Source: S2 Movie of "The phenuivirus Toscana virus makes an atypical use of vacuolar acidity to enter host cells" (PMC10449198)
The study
The authors label Toscana virus (TOSV), a sand fly-borne phenuivirus, with fluorescent dyes and use human neurons and cell lines to examine its binding, uptake, intracellular trafficking and membrane fusion.

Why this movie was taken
It is a live-cell companion to fixed-cell imaging of virus and endosomal markers. Human A549 epithelial cells stably expressing EGFP-Rab7a (green, a marker of late endosomes) were exposed to TOSV labelled with ATTO647N on its surface glycoproteins (magenta) at MOI 10. They were imaged by confocal microscopy at 37°C, with virus present throughout. There is one merged two-colour panel, 100 by 100 pixels, with no drug or mutant. One frame was taken every 15 s; the 21 frames carry a printed clock from 24:00 to 29:00, apparently min:s after warming. The caption gives 25 min of imaging, so this file seems to be an excerpt, though the clock runs past 25 min. No scale is given.

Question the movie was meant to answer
Where are the virus particles relative to Rab7a-labelled vesicles during this period, and how does each move over time?

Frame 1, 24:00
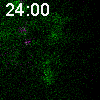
TOSV is meeting the endosomes of an A549 cell, although one frame cannot yet show whether either virus is inside them. In general, phenuivirus particles bind the surface through Gn and Gc and are taken up into early endosomes. As these mature, Rab5 gives way to Rab7a, whose effectors link the membrane to dynein and kinesin and help it fuse with late endosomes and lysosomes. In relatives of TOSV, acid below about pH 5.8 triggers Gc to fuse viral and endosomal membranes, some 20 to 60 min after uptake (PMC7918600), so this movie samples a plausible period. Because ATTO647N sits on the glycoproteins, it follows particles and their envelope proteins but cannot by itself show fusion; the dye would stay in the endosomal membrane afterwards.

At 24 min, EGFP-Rab7a is partly spread as a faint haze, probably the cytosolic GDI-bound pool plus out-of-focus vesicles, and partly concentrated in a few patches that are likely late endosomes or clusters of them. The haze fades to one side, perhaps at a thin cell margin. Two TOSV signals lie close together, one compact and one more diffuse, and both are well apart from the most distinct Rab7a patches. A few pixels carry both labels, but at this noise level that is not convincing association. Either virus could be in a weakly labelled maturing endosome, in an earlier compartment, or still at the surface; their subsequent movement relative to Rab7a should help discriminate.

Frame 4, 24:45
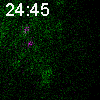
The late endosomes are being reorganised faster than the TOSV is moving, which suggests the two virus signals are not riding on the most mobile Rab7a compartments. The Rab7a patches change position and shape within 15 s: the distinct patch farthest from the virus gives way to two separate patches, then a single compact one, and is now a broader patch near its original site. The patch nearer the thin side has faded into the haze. Microtubule motors pulling vesicles back and forth probably explain this, although vesicles leaving the focal plane would look similar, and individual ones cannot be tracked at this interval.

Both viruses persist and keep roughly their spacing, shifting only slightly in the same direction, so cell or stage drift could account for it. Such confinement fits a tethered endosome or a surface-bound particle. The two may already differ in compartment: Rab7a at the upper virus is about 1.4 to 1.6 times its surroundings in each frame from 24:15, weak but more than most nearby sites show, while the lower virus has no consistent excess. The upper one could therefore be in a maturing endosome that is starting to carry Rab7a, or beside a late one.

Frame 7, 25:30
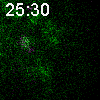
The upper TOSV is now travelling with a Rab7a-positive compartment, probably a late or maturing endosome. Its signal advances toward the lower virus by more than two spot widths in 45 s, most of it after 25:00, and the Rab7a patch moves with it, staying within about one spot width. Rab7a on the virus also climbs frame by frame, from about 1.6 times its surroundings at 24:45 to 2.7 times at 25:30. Rab7a recruitment onto the virus's own endosome would give such a gradual gain, and so could docking or fusion with a late endosome, or the vesicle settling into focus. A vesicle passing at another depth is less likely to keep the same course.

The lower TOSV moves about half as far, becomes fainter and more diffuse, and gains no clear Rab7a, so the gap narrows late in the interval. The distant Rab7a patch goes mainly sideways and partly back on itself, so drift alone no longer explains the viral movement; microtubule-based transport is plausible. The envelope dye spreading at 25:30 could reflect motion or defocus, so it does not show viral fusion.

At 25:30 a third, faint TOSV signal shows between the digits of the printed clock, which hides most of it and any Rab7a there.

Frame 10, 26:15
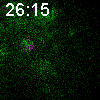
The two TOSV signals meet briefly at one Rab7a-positive late endosomal site, where neighbouring endosomes have probably docked. The lower virus is still a distinct faint spot beside the upper one at 25:45, but at 26:00 a single compact patch coincides with the Rab7a. That patch holds about as much envelope signal as the two viruses did separately at 25:15 to 25:30, so both are probably in it and the lower one has not simply left focus. In other mammalian cells, the Rab7 effector RILP and the GTPase Arl8b help bring the HOPS tethering complex to these membranes for SNARE-driven fusion, though their relative roles are debated (PMC4432227); at this resolution, two vesicles pressed together would look like one that had fused.

Rab7a has stayed with the upper virus while it travelled, though it dips at 25:45, and the other Rab7a patches shift, fade or reappear. The shared site advances only slightly, so transport has slowed or become tethered.

By 26:15 the union already looks incomplete: a compact TOSV focus lies to one side of the Rab7a, in the direction where the lower virus was, and a weaker, broader one remains on it. The particles may occupy adjoining vesicles or different parts of one compartment; movement between channel scans could also offset the labels. The envelope dye gives no sign of dispersal, but it cannot rule out viral fusion.

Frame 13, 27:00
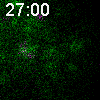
The two TOSV signals still share a Rab7a-positive neighbourhood but are separating, so the late endosomes carrying them were probably docked rather than fully merged. The compact focus and the weaker one lie side by side through 26:30, and by 26:45 they have drawn apart into two clear foci with Rab7a between and beside them. Two particles moving apart inside one enlarged endosome, or a tubulating or dividing one, would look much the same.

The pair keeps Rab7a while shifting further in its earlier direction, mostly after 26:30, which suggests the compartments are moving together, probably along microtubules. By 27:00 Rab7a overlaps the upper focus best, while the lower one has dimmed. That dimming could be defocus or bleaching, so it is not evidence of viral fusion.

A third TOSV signal emerges from under the printed clock at 26:45 and is clearer at 27:00, with little Rab7a on it. It need not be a new arrival, because envelope signal showed between the digits from 25:30 to 26:00 and was probably this particle. It may be in an earlier endosome or bound at the surface. A faint fourth signal shows at the opposite side of the clock, deeper in the cell, by 26:15 to 26:30 and again at 27:00, too weak to assign to a compartment.

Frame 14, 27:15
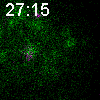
The two TOSV-carrying compartments are staying together while rearranging around each other, as docked late endosomes, or subdomains of one flexible endosome, would do. The upper focus shifts sideways to lie almost directly above the lower one, and the pair draws slightly closer. Rab7a moves with the upper focus and still overlaps it best, which strengthens the case that this virus is in, or attached to, a late endosome. Uneven motor pulling on linked membranes could produce such a pivot.

The lower TOSV is brighter again, mostly beside rather than within the Rab7a signal. That recovery makes bleaching an unlikely cause of its 27:00 dimming; movement through focus fits better.

The third TOSV barely moves and still lacks clear Rab7a, consistent with a surface-bound particle or an earlier endosome. Far from the virus, one Rab7a patch tightens into a rough ring, possibly the limiting membrane of an enlarged endosome, though noise could mimic this, while its neighbour fades.

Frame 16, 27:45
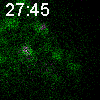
The third TOSV has probably been delivered to a late endosome, so my reading of it as a surface particle now looks less likely. It jumps about two spot widths by 27:30, roughly parallel to the thin margin and not toward the cell interior, to the edge of a Rab7a patch already lying ahead of it, then nearly stops. By 27:45 its dimmer, broader signal overlaps that patch, with Rab7a about twice the level around it. The docked pair hardly moves during the jump, which argues against drift. A fast run followed by a stop fits an endosome carried along a microtubule and then tethered to a Rab7a compartment, though overlap at different depths remains possible. The broader envelope signal could be motion or defocus, so viral fusion cannot be inferred.

In the pair, the upper TOSV becomes more compact within persistent Rab7a, strengthening its late endosomal assignment, while the lower one fades again, probably leaving focus. The distant Rab7a ring is gone by 27:30 and a patch appears closer to the pair, so that endosome either moved or was replaced.

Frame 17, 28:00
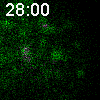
The third TOSV appears to be holding on to its Rab7a compartment, which supports delivery to a late endosome over a chance overlap at different depths. Its signal tightens again and shifts slightly toward the thin margin, and the surrounding Rab7a shifts the same way but farther, now lying on both sides of the virus. The docked pair does not make that shift, so drift is an unlikely cause. Virus inside an enlarged endosome, or caught between two small ones, would look alike. The refocused spot also suggests that the broad signal at 27:45 was motion or defocus, not dispersal of envelope protein.

In the pair, the lower TOSV brightens again and almost joins the upper one, as expected for linked compartments rocking through focus. Rab7a stays on the upper virus but is weaker and now mostly on its other side, so the two probably keep rearranging around each other.

Among virus-free endosomes, one Rab7a patch stays put, while the outermost seems to move toward the thin margin, unless another replaced it.

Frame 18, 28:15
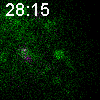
The third TOSV seems to have parted from its Rab7a compartment, so my 28:00 case for stable delivery to a late endosome now looks too strong. A diffuse envelope signal lies some distance away, partly behind the printed clock, while a Rab7a patch remains near the previous site with little virus on it. If this is the same particle, brief contact between its carrier and a late endosome, followed by motor-driven departure, would explain the split. Loss of focus plus arrival of another particle would look similar, and the diffuse signal could be motion or defocus rather than viral fusion.

The docked pair stays linked and nearly in place. Rab7a persists around the upper TOSV, while the lower one has little Rab7a, which keeps adjoining compartments or distinct endosomal subdomains plausible.

Among virus-free endosomes, the stationary one condenses into a compact Rab7a patch, and the outermost disappears from its site, having moved or left focus.

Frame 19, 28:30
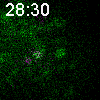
The upper TOSV is most likely being carried by its Rab7a-positive late endosome, because virus and Rab7a make the same large jump within 15 s and still overlap at the end. This is the strongest evidence so far for that assignment, as a vesicle passing at another depth would be unlikely to match the move. The lower TOSV and the compact virus-free Rab7a endosome barely shift, so drift cannot explain it. The run heads toward the thin margin, perhaps by kinesin, though microtubule polarity is not visible here.

The lower TOSV stays behind with little Rab7a, and the gap widens. This favours separate compartments that had docked over subdomains of one endosome, although a stretched link or a swap of the two particles between frames remains possible.

The diffuse third TOSV persists at the clock's edge, slightly farther out from under it, while the nearby Rab7a has shifted toward the thin margin and loosened, which supports their separation.

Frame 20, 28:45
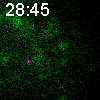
The upper TOSV seems to have separated from the Rab7a-positive compartment it had been travelling with. Loose Rab7a stays near the last shared site with almost no virus on it, while a diffuse TOSV signal with no Rab7a above the haze lies farther toward the thin margin. If this is the same particle, its carrier may have undocked and continued outward, so the late endosome may have been docked to it instead of containing it. However, faint scattered envelope signal had been near there since 27:45, so another particle may be coming into focus as the upper one leaves it. The spread could be motion or defocus and does not show viral fusion.

The lower TOSV holds its place and sharpens, with Rab7a mainly beside it, as a tethered carrier would.

The third TOSV moves farther from the clock, along the cell's thinner side, and remains diffuse. Rab7a at its centre is no brighter than the surrounding haze, so renewed contact with a late endosome is not shown. The compact virus-free endosome shifts and dims, and another Rab7a patch brightens deeper in the cell, so the late endosomes remain mobile.

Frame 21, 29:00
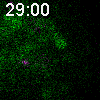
The TOSV signals end this excerpt apart from the clearest late endosomes, so even the upper virus's association, which had lasted about four minutes, may not have been permanent. The lower TOSV stays compact with little Rab7a on it, and the loose Rab7a that lay beside it has dispersed into the haze. The diffuse signal, possibly the upper TOSV, moves back inward without clear Rab7a, so continued outward travel is not supported. The third TOSV, still diffuse, also shifts inward without gaining a distinct Rab7a patch.

All three signals and the outer virus-free endosome shift the same way, so drift or slight cell movement may account for part of this, although the diffuse signals appear to move farther.

That virus-free endosome brightens and extends toward where Rab7a lay near the third TOSV. Contact or fusion between late endosomes could explain this, as could refocusing. Whether any virus has fused remains undetermined.

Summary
TOSV is moving among the endosomes of an A549 cell, and one virus gains Rab7a and travels with it for minutes, as expected for a maturing or late endosome. In other cells, Rab7 effectors link such endosomes to dynein and kinesin (PMC6331085), and RILP and Arl8b help recruit HOPS tethers (PMC4432227); none is labelled here, so microtubule transport and docking are inferred.

At 24:00 two TOSV signals lie near each other, apart from the clearest Rab7a patches. Rab7a at the upper one rises from weak at 24:15 to nearly three times its surroundings at 25:30, while both move together toward the lower virus. At 26:00 the two viruses share one compact Rab7a-positive site, where their compartments probably docked. They are uneven again by 26:15, clearly separate at 26:45, and then shift and pivot together, the upper virus keeping Rab7a while the lower mostly lies beside it. A third TOSV, partly hidden under the clock from about 25:30, reaches a Rab7a patch at 27:30–28:00, then seems to part from it by 28:15. At 28:30 the upper virus and Rab7a appear to jump together, but by 28:45 they seem separate. At 29:00 all three TOSV signals have little distinct Rab7a. Virus-free late endosomes shift, fade and reappear throughout. The envelope dye cannot show whether any virus fused.

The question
The movie answers this partly. Some TOSV lies in or against Rab7a-labelled vesicles: the upper virus has a Rab7a patch within about one spot width in every frame from 24:30 to 28:30, strongly from 25:15, and the third lies at one from 27:30 to 28:00. The lower virus is mostly adjacent, and at 24:00 and 29:00 the TOSV signals are largely apart from distinct Rab7a patches. The upper virus and its Rab7a move together, most clearly at 24:45–25:30 and 28:30, amid pauses, until an apparent separation at 28:45. Many Rab7a vesicles move without virus. Noise, one optical plane, 15 s intervals and no scale leave identities, true co-residence and speeds uncertain. One small field cannot show how common this is.

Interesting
1. Rab7a builds up on the upper virus over about a minute as the two travel together. This could be Rab7a recruitment to the virus's own endosome or docking with a late one. Confidence is high for the gain, low for its cause, because refocusing could contribute. Fast volumetric imaging with Rab5 and Rab7a together would show whether one replaces the other.

2. Two viruses stay paired from about 26:00 to 28:15 with unequal Rab7a, suggesting docked carriers at different maturation stages or subdomains of one endosome; the lower virus staying behind at 28:30 favours separate carriers. Confidence is moderate for pairing, low for the cause. Super-resolution or correlative electron microscopy could separate these, and HOPS depletion would test tethering.

3. Rab7a contact may be reversible. The third TOSV moves abruptly at 27:15–27:30, stops at Rab7a, then seems to leave it by 28:15, and the upper one parts at 28:45. This fits motor-driven runs and temporary docking before stable delivery. Confidence is low to moderate, because particles may have left focus or been swapped. Faster imaging with labelled microtubules, plus nocodazole or dynein inhibition, would test it; a pH-sensitive dye could show whether contact coincides with acidification.

